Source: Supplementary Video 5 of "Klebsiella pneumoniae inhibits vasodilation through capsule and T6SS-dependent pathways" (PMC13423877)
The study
The authors use isolated rat mesenteric arteries and cultured human endothelial cells to ask whether and how the bloodstream bacterium Klebsiella pneumoniae affects the function of blood vessels, including their responses to the agonist acetylcholine (ACh).

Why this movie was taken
It belongs to the tests of endothelial calcium signalling. Small rat mesenteric arteries were cut open lengthwise, pinned flat and loaded with the calcium dye Cal-520 (greyscale, brighter when calcium rises); the endothelium was imaged by wide-field fluorescence (16x objective, 488 nm excitation, acquired at 10 Hz). Left panel, 'Control': non-infected. Right panel, 'kp43816': after 1 h with K. pneumoniae strain ATCC43816. In the experiment's design the same vessel is recorded before and after infection; the caption does not say whether that is so for these two panels. The caption gives 100 nM ACh for the movie; the moment of addition is not stated. The printed clock runs from 0.0 to 199.7 s over 453 frames, about 0.44 s apart. No scale bar is visible in the frames supplied.

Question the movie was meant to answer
How does calcium in individual endothelial cells behave over the recording with ACh, and does it differ between the non-infected and infected endothelium?

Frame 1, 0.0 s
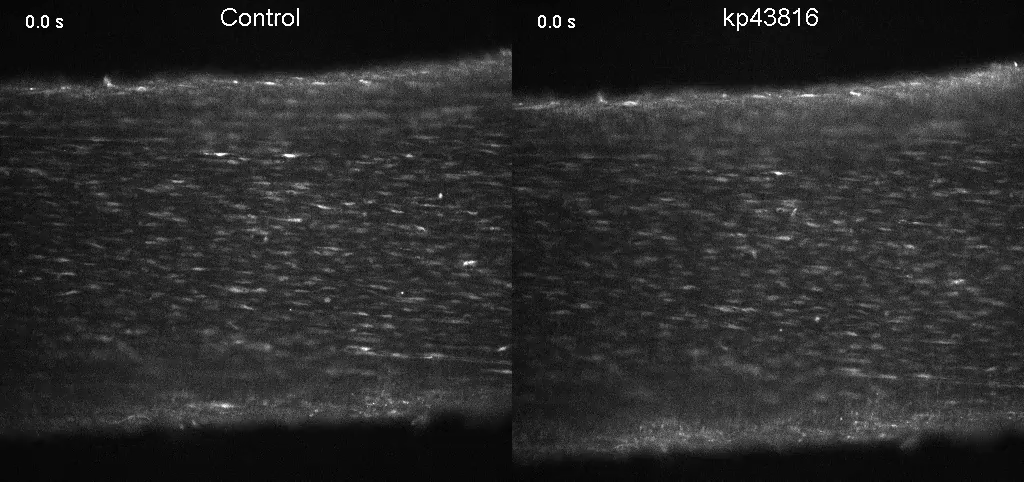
The endothelium, the single cell layer lining the artery, lies exposed here as a sheet of spindle-shaped cells, mostly aligned with the vessel's long axis as flow-conditioned endothelium usually is. From other work, ACh acts on endothelial M3 receptors: Gq and phospholipase C generate IP3, which releases calcium from the endoplasmic reticulum, and calcium entry helps sustain the rise. Calcium then activates eNOS and the small- and intermediate-conductance potassium channels, which relax the underlying smooth muscle. Sensitivity varies between neighbouring cells, and the sheet pools their signals [PMC4836367]. The experiment asks whether an hour with K. pneumoniae alters this signalling.

Both endothelia look close to rest: most cells are dim, with a scattered few brighter and no coordinated rise. Those few could be spontaneously active, but uneven dye loading, thicker perinuclear cytoplasm or damaged cells would look the same in one frame. The infected sheet remains populated with aligned cells, so there is no sign of gross denudation. The two sheets match cell for cell once a small displacement is allowed for, so both panels show the same vessel. Matched cells also have nearly the same brightness at rest, so infection has not obviously emptied them of dye or raised their resting calcium, although display scaling could hide a difference. Each cell can therefore serve as its own control.

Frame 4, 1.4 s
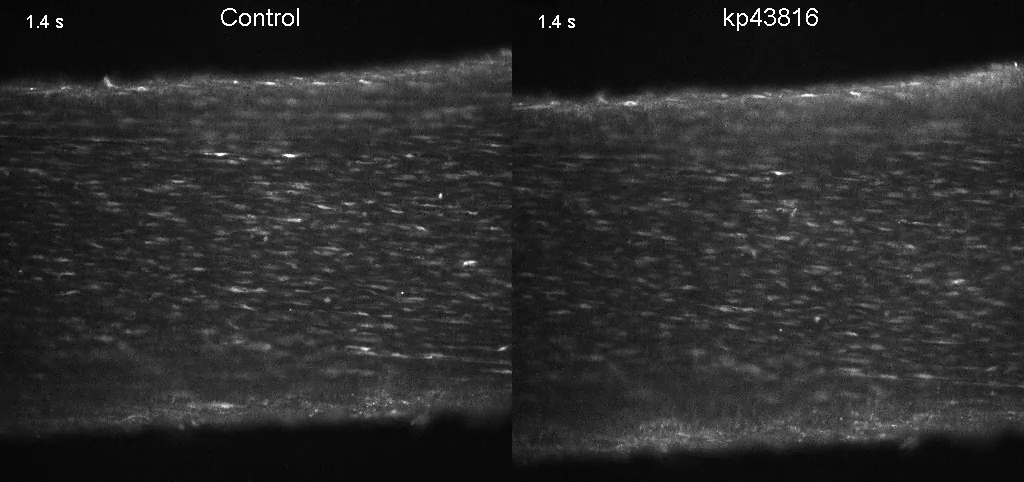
Both endothelia stay at rest over these 1.4 s. The same few bright cells keep their brightness in the control and infected sheets, their dim neighbours stay dim, and no cell starts a clear rise or passes one to the cells beside it. ACh-driven IP3 release has therefore not visibly begun, probably because the agonist has not yet been added or has not reached the cells.

The steadiness weakens the idea that the bright cells were caught in very brief calcium flashes. It does not rule out slower spontaneous activity, because endothelial calcium transients in other arteries commonly last several seconds or more. Uneven dye loading, thick perinuclear cytoplasm or chronically high calcium in damaged cells all remain possible. This short stretch gives a usable baseline for both conditions, and the infected cells show no obvious extra spontaneous firing.

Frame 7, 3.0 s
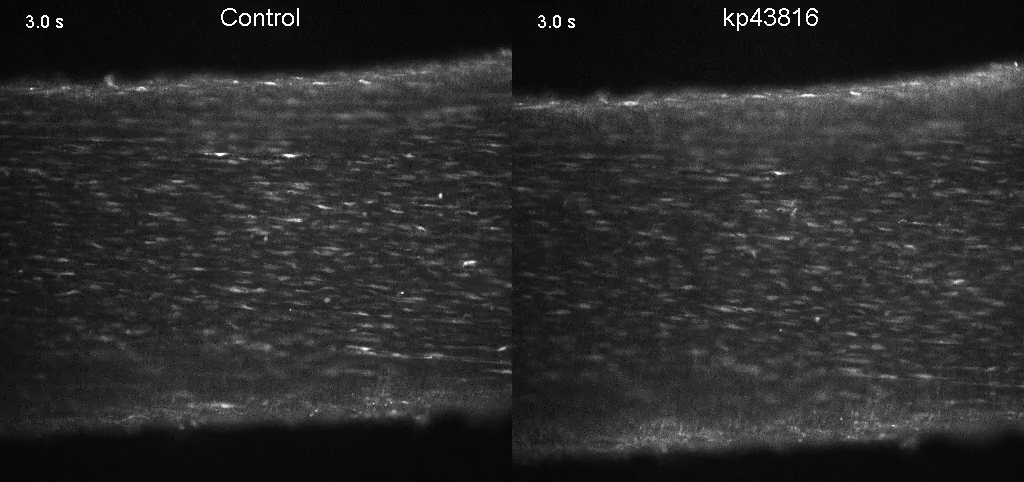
Both endothelia remain at rest. The same cells stay bright, their neighbours stay dim, and no cell in the control or infected sheet shows a calcium rise larger than the frame-to-frame flicker, so there is still no visible response to ACh.

Three seconds of constant brightness make it more likely that the bright cells differ in dye content, thickness or resting calcium, rather than being caught during a fast calcium release. A slow plateau lasting many seconds would still look like this. Resting endothelium probably holds calcium low because SERCA pumps and plasma-membrane extrusion balance the leak from the endoplasmic reticulum and entry from outside. The infected cells show no progressive rise, so over this short window there is no sign of calcium overload developing across the sheet. This says nothing yet about whether their IP3-sensitive stores can respond to ACh.

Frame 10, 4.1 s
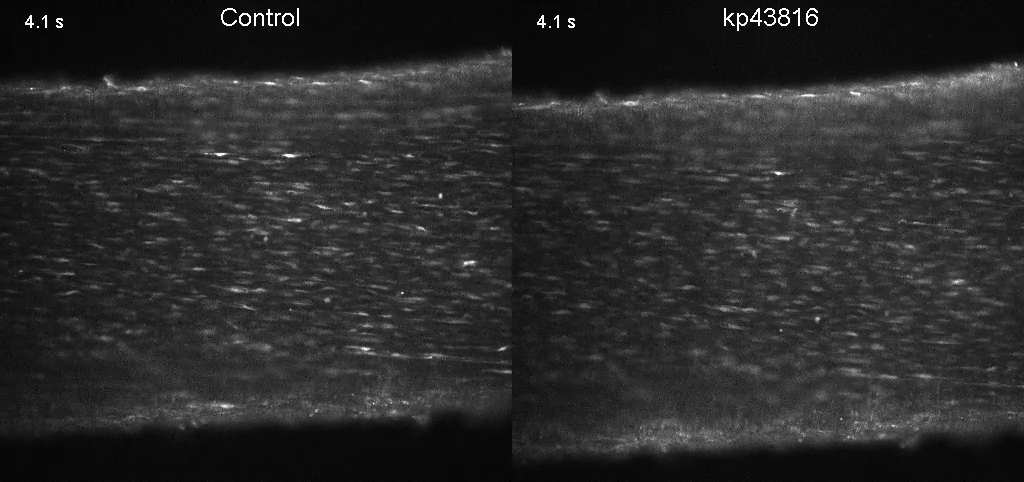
Both endothelia stay at rest, with no ACh response visible in either. The same control and infected cells remain bright beside dim neighbours. The slight differences in graininess are shared across the sheet, so they do not indicate calcium release in particular cells.

The cut edges and cell landmarks also hold their positions, so no obvious smooth-muscle contraction or relaxation is pulling on the sheet, although pinning would hide small changes in tone. Calcium leak and removal are probably still in balance in both conditions.

The clock advances unevenly, with closely spaced frames separated by gaps of nearly a second, so a very brief local calcium release could be missed. An ACh rise lasting several seconds, as is common in other arteries, should still be caught. The quiet baseline so far therefore shows no infection effect on slow spontaneous signalling, but it is too short to exclude rare events.

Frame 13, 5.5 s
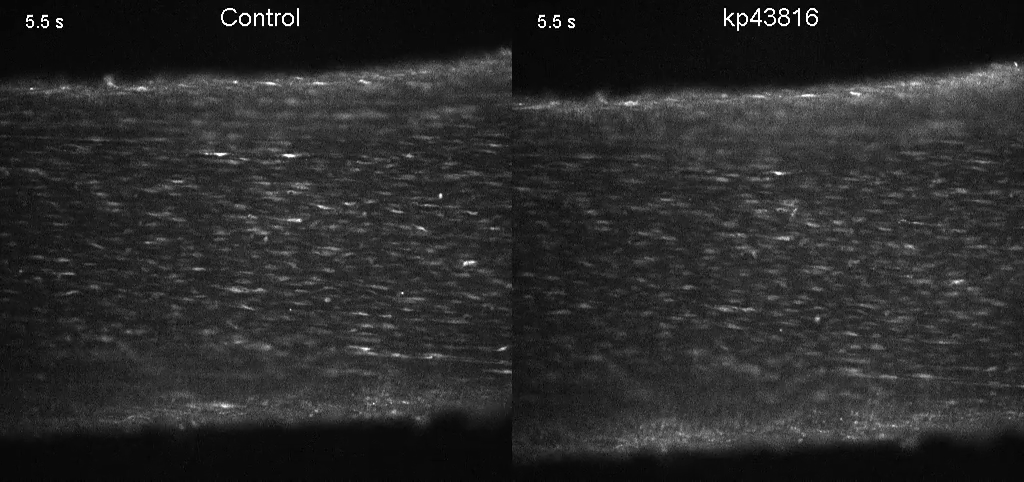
Both endothelia remain at rest through 5.5 s. The bright control and infected cells hold their brightness, their neighbours stay dim, and no cell shows a rise that outlasts the frame-to-frame flicker, so ACh has still not visibly triggered calcium release.

The cells along the cut margins add a little. Several stay bright in both conditions, and no calcium wave travels from them into the sheet. Cutting can injure endothelial cells and let calcium in, and in other endothelia an injury wave spreads through released ATP and gap junctions but fades within minutes. Any such wave here had probably ended before recording. The margin cells may now hold high calcium while uncoupled from their neighbours, although tissue folded at the edge could also look bright.

The infected sheet shows no more spread from its margins than the control, but its response to ACh remains untested.

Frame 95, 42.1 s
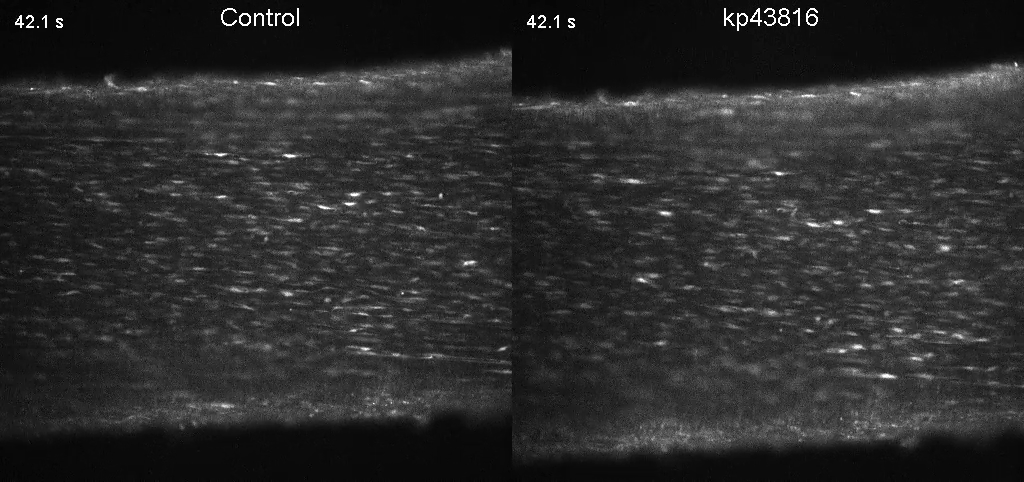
Both endothelia are leaving rest together, and the infected sheet is recruiting more cells and driving them harder. Nearly every cell in both stayed flat until about 37 s. A mid-sheet pair of control cells then rises at about 37 s and the first infected cells at about 38 s. By 42.1 s roughly 80 of some 500 matched infected cells have begun, against about 50 of the same cells in the control, where a small mid-sheet cluster is the most obvious.

ACh is probably just arriving, at almost the same time in both recordings, so earlier delivery does not explain the stronger infected start. The most sensitive cells probably cross the threshold for IP3-driven release first: two of the cells among the earliest in the control are also among the earliest in the infected sheet, which suggests sensitivity belongs to the cell and survives infection. Recruitment is scattered, with no front advancing along or across the vessel, so one travelling wave is unlikely.

These first rises last about 2-3 s at half height and fall by half within 1-2 s of their peak, probably as SERCA and extrusion clear the calcium. Events of that length would have been caught in the baseline, so spontaneous firing at rest was rare in both conditions.

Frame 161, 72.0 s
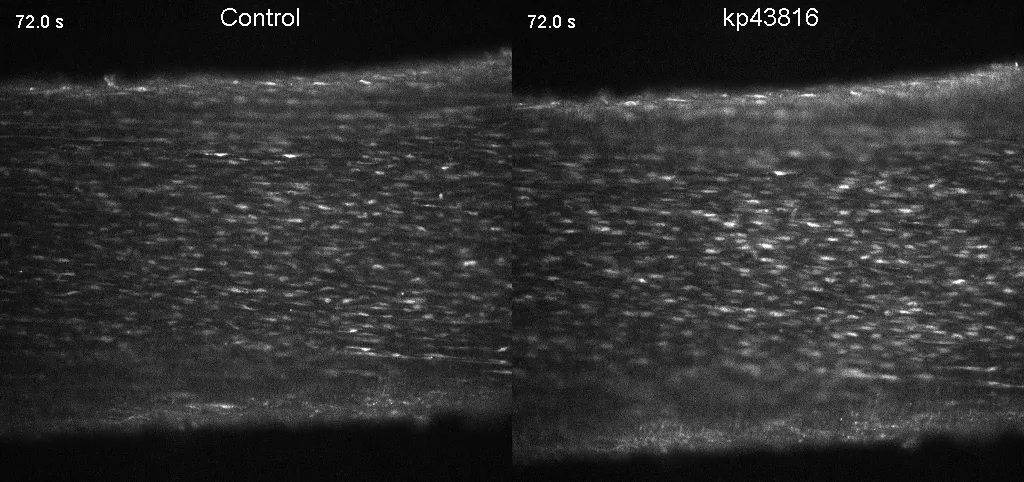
The infected endothelium is now responding to ACh across most of the sheet, while the same cells in the control respond more weakly. Both sheets rise in step, reaching half their maximum at about 45 s and levelling off at about 52-54 s. They differ in how far they go: between 42 and 60 s about 350 of some 500 matched infected cells pulse, against about 190 in the control, and the infected sheet fires well over twice as many pulses. Activity is densest from mid-sheet toward one end in both conditions.

The control is not silent. Many of its cells pulse repeatedly, but with smaller peaks. Infected cells take turns: one small cluster is bright at 68 s and mostly faded a second later, while others rise elsewhere. Frames 0.1 s apart look nearly identical, so these are real transients rather than noise. The cells are probably cycling between IP3-receptor release and SERCA reuptake, each at its own pace, as ACh-stimulated endothelium does elsewhere [PMC4836367].

Because both sheets began and levelled off together, earlier ACh arrival cannot explain the gap. Infection could enhance release or entry, but a higher local ACh level, prior ACh exposure or time in the bath remain possible. Unequal dye loading is unlikely, since the same cells were equally bright at rest. Stronger calcium signals need not mean better dilation, which also depends on eNOS and potassium channels.

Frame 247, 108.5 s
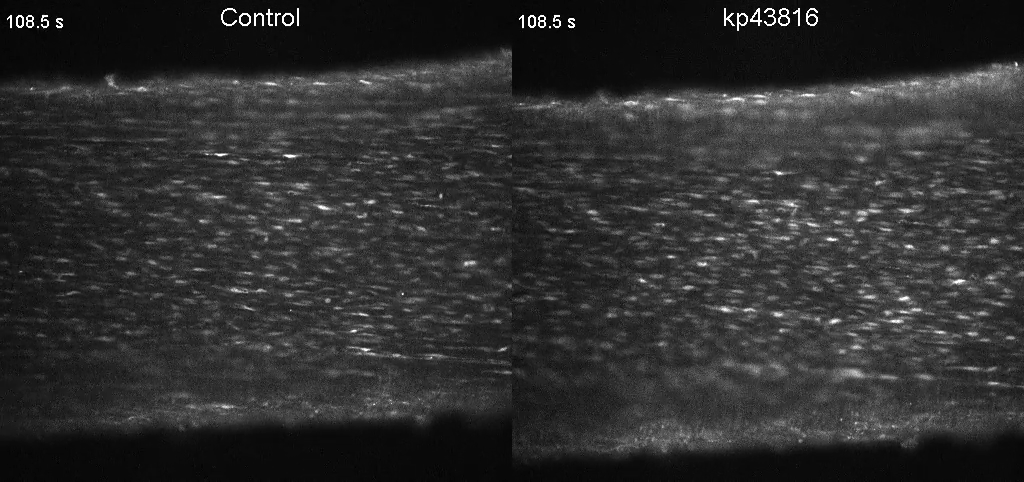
Both endothelia keep cycling calcium some 70 s after the first flashes, and both are now past their peak. The infected sheet's mean rise has slipped to roughly 70% of its maximum and the control's to about 75%, with fewer cells firing in each. The infected sheet still has far more active cells, about 310 against 180 of some 500 in the last seconds of this stretch, densest from mid-sheet toward the same end in both.

Timing separates the two conditions most clearly. Among 159 cells that pulse repeatedly in both, the typical interval over the first minute of response is about 8 s in the control and under 5 s after infection, and every one is faster when infected. Neither dye content nor display brightness should change pulse frequency that way, so IP3-driven release probably restarts sooner in the infected cells, through more IP3, more sensitive receptors or quicker store refilling. Unequal ACh exposure could do the same.

One infected cell is bright at 105.0 s and largely faded by 107 s, while cells in a short row brighten from about 107 s and stay bright beyond a second; coupling or similar sensitivity could explain the row. Some continuously bright infected cells were already bright at rest, which suits heavy dye loading or damage. A few were dim at rest and now hold a raised level with ripples, so they are sustained responders.

Stores are not exhausted, but partial receptor desensitisation or falling IP3 may explain the decline.

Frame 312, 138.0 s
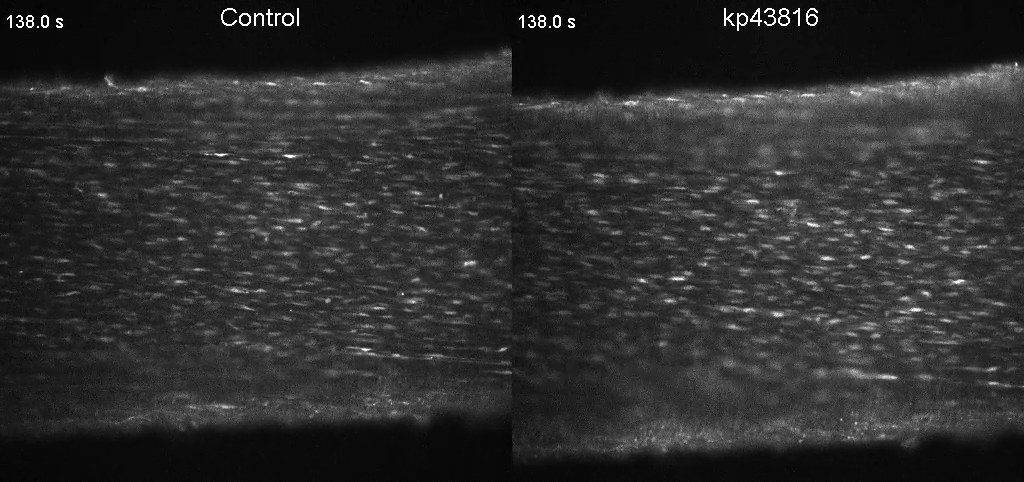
Both endothelia are still oscillating about 100 s after the first flashes, and both responses are waning in parallel. Each sheet's mean rise has fallen to nearly 60% of its maximum. About 280 of some 500 matched infected cells still fire, against about 140 in the control, so the infected advantage lies in the strength, number and rate of responses more than in their persistence so far. Desensitising receptors, falling IP3 or less complete store refilling could cause the shared decline; bleaching contributes only a few percent.

Individual infected cells fire repeatedly. One near mid-sheet is bright at 132.5-133.1 s, dims from about 134 s and is bright again by 137.1 s. Repeats about 4 s apart fit IP3 receptors releasing calcium, closing as calcium feeds back on them, and reopening once SERCA has reloaded the store.

Other infected cells differ in timing: one brightens by 133.1 s and remains bright to 138.0 s, while several neighbours flare around 135 s and soon fade. In one adjacent pair, the second cell brightens just after the first and outlasts it. No wave crosses the sheet, and with so many cells pulsing, chance could easily supply such a pair.

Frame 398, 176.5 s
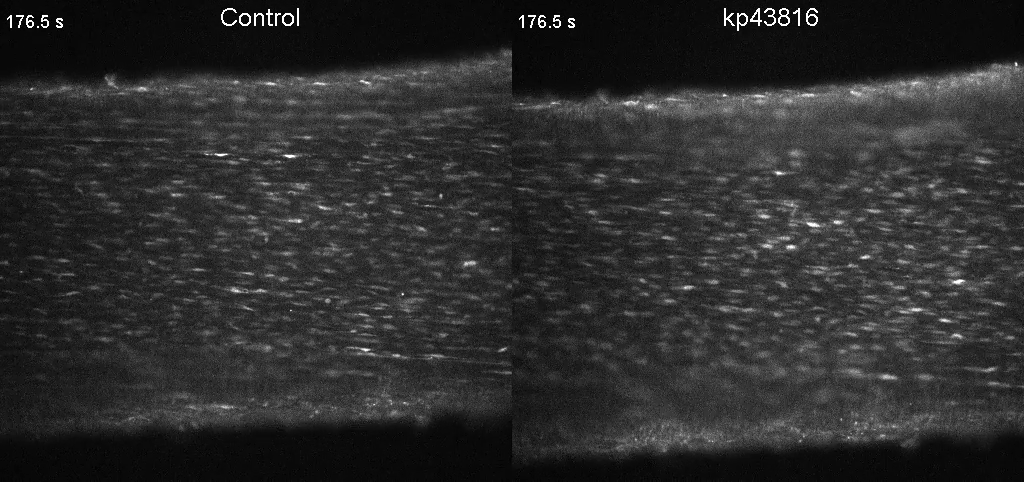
Both endothelia are still cycling calcium almost 140 s after the first flashes, and both continue to fade slowly. Some 255 of about 500 matched infected cells now fire, fewer than at 138.0 s, against about 125 in the control. Store refilling keeps large infected transients going, but the whole sheet no longer holds its early level.

Two near neighbours in the infected mid-sheet show how independent the cells are. One is bright at 171.0 s, dims, and is bright again at 175.8 s; the other peaks at 172.1 s and again at about 176.5 s. Over those two cycles the second cell trails by about a second, as coupled cells would. Over the preceding 25 s, however, its delay wandered between about 1 and 6 s, so the two are not locked and their brief alignment probably reflects similar intrinsic periods. IP3 or calcium could still cross gap junctions without setting the rhythm.

Coordination therefore stays weak: another mid-sheet pair flares at 174.0 s and has faded by 175.1 s, while no wave crosses the sheet. Asynchronous cycling with only small, changing groups of linked cells is also described in other ACh-stimulated arteries [PMC4836367].

The infected cells' continued large transients show no general failure of ACh-driven calcium release, so any impaired dilation would probably arise downstream.

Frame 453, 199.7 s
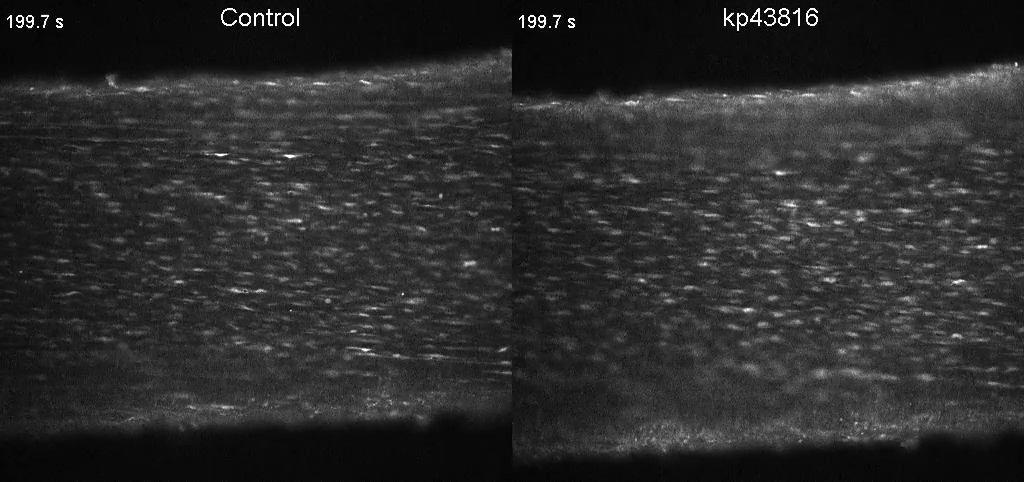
Both endothelia are still cycling calcium as the recording ends, about 160 s after the first flashes, but both responses have clearly waned. In the last 14 s about 240 of some 500 matched infected cells fire, down from nearly 360 around 60-75 s; in the control about 100 fire, down from nearly 220. The infected response is therefore still larger and has lost a somewhat smaller share of its active cells, although weak control pulses are easier to miss.

One infected mid-sheet cell bright at 195.0 s fades and is bright again by 199.1 s, an interval of about 4 s. It was among the first to respond at 38 s, so a sensitive cell can keep releasing and refilling its store throughout. Close neighbours flare in a loose sequence: one at 196.5-197.1 s, then a pair at 198.1 s that is fading by 198.5 s. That fits similar intrinsic timing at least as well as coupling, again without a sheet-wide wave. Among infected cells that look continuously bright, some were just as bright before ACh, while others remain above their own resting level and ripple, as sustained responders would.

Within this one vessel, infected cells keep their ACh-driven release and refilling, and cycle more often and more strongly than the same cells did in the control recording. Infection may sensitise IP3 signalling, but ACh exposure, prior ACh or elapsed time remain possible, and dilation itself is not measured here.

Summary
The endothelium turns ACh into calcium signals. From other work, M3 receptors generate IP3, the endoplasmic reticulum releases calcium, SERCA refills it, and the signal drives eNOS and potassium channels that relax smooth muscle. The panels match cell for cell, so one vessel is seen before and after infection, and matched cells are equally bright at rest. Both endothelia stayed quiet until about 37-38 s, then rose together: half-maximal at about 45 s, level by about 52-54 s. Infected cells responded in greater number, about three quarters of some 500 matched cells against about half in the control, and more strongly, with peaks typically twice as large. Cells pulsed singly for about 2 s at a time, unsynchronised, in both conditions. Among cells oscillating in both, the interval shortened from about 8 s in the control to under 5 s after infection. Both responses waned steadily after about 60-75 s, yet many cells were still pulsing at 199.7 s. A few infected cells that were dim before ACh held a raised plateau instead.

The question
Largely answered for this vessel. Individual cells are silent at rest and oscillate from about 38 s to the end in both conditions. Infected endothelium does differ: the same cells respond more often, more strongly and faster (72.0-199.7 s), and almost no cell responds only in the control. Simultaneous onset argues against earlier ACh delivery, and the change in pulse interval argues against dye loading or display scaling. ACh-driven release is therefore preserved, even increased. In the study's separate recordings of intact arteries, 100 nM ACh widened a control vessel by about 65% at its peak but an infected vessel not visibly, so the lost dilation probably lies downstream of endothelial calcium, for example in nitric oxide, potassium channels or smooth muscle. This is one vessel: ACh concentration, prior ACh or an hour's delay could contribute, although ACh repeated 10-15 min apart gives reproducible calcium signals in such arteries [PMC6891240, PMC7042112]. Replicate vessels and an uninfected time control are needed.

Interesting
Strong responders stay strong: a cell's peak in the control predicts its peak after infection (correlation about 0.8). Infection seems to turn up an existing map of sensitivity rather than make a new one, though shared differences in dye brightness contribute to that figure. I am fairly confident of the pattern. Dose-response curves in the same cells before and after infection would show whether sensitivity or maximum changes.

Pulses slow with time in both conditions, late intervals typically being about 1.3 times early ones; one infected cell goes from about 6 s to roughly 12 s. Falling IP3, receptor desensitisation or slower store refilling could explain this. I am confident of the slowing, not its cause. Varying ACh dose, or blocking calcium entry or partially blocking SERCA, would help separate these.

Neighbours look coordinated in places, but pulses in cells more than about one cell length apart align hardly more than distant cells do, and one apparently linked pair drifted out of step. Coupling is at most weak and very local, and the slight excess between touching profiles could be one cell counted twice. My confidence is moderate. Segmenting whole cells and adding a gap-junction blocker would test it.

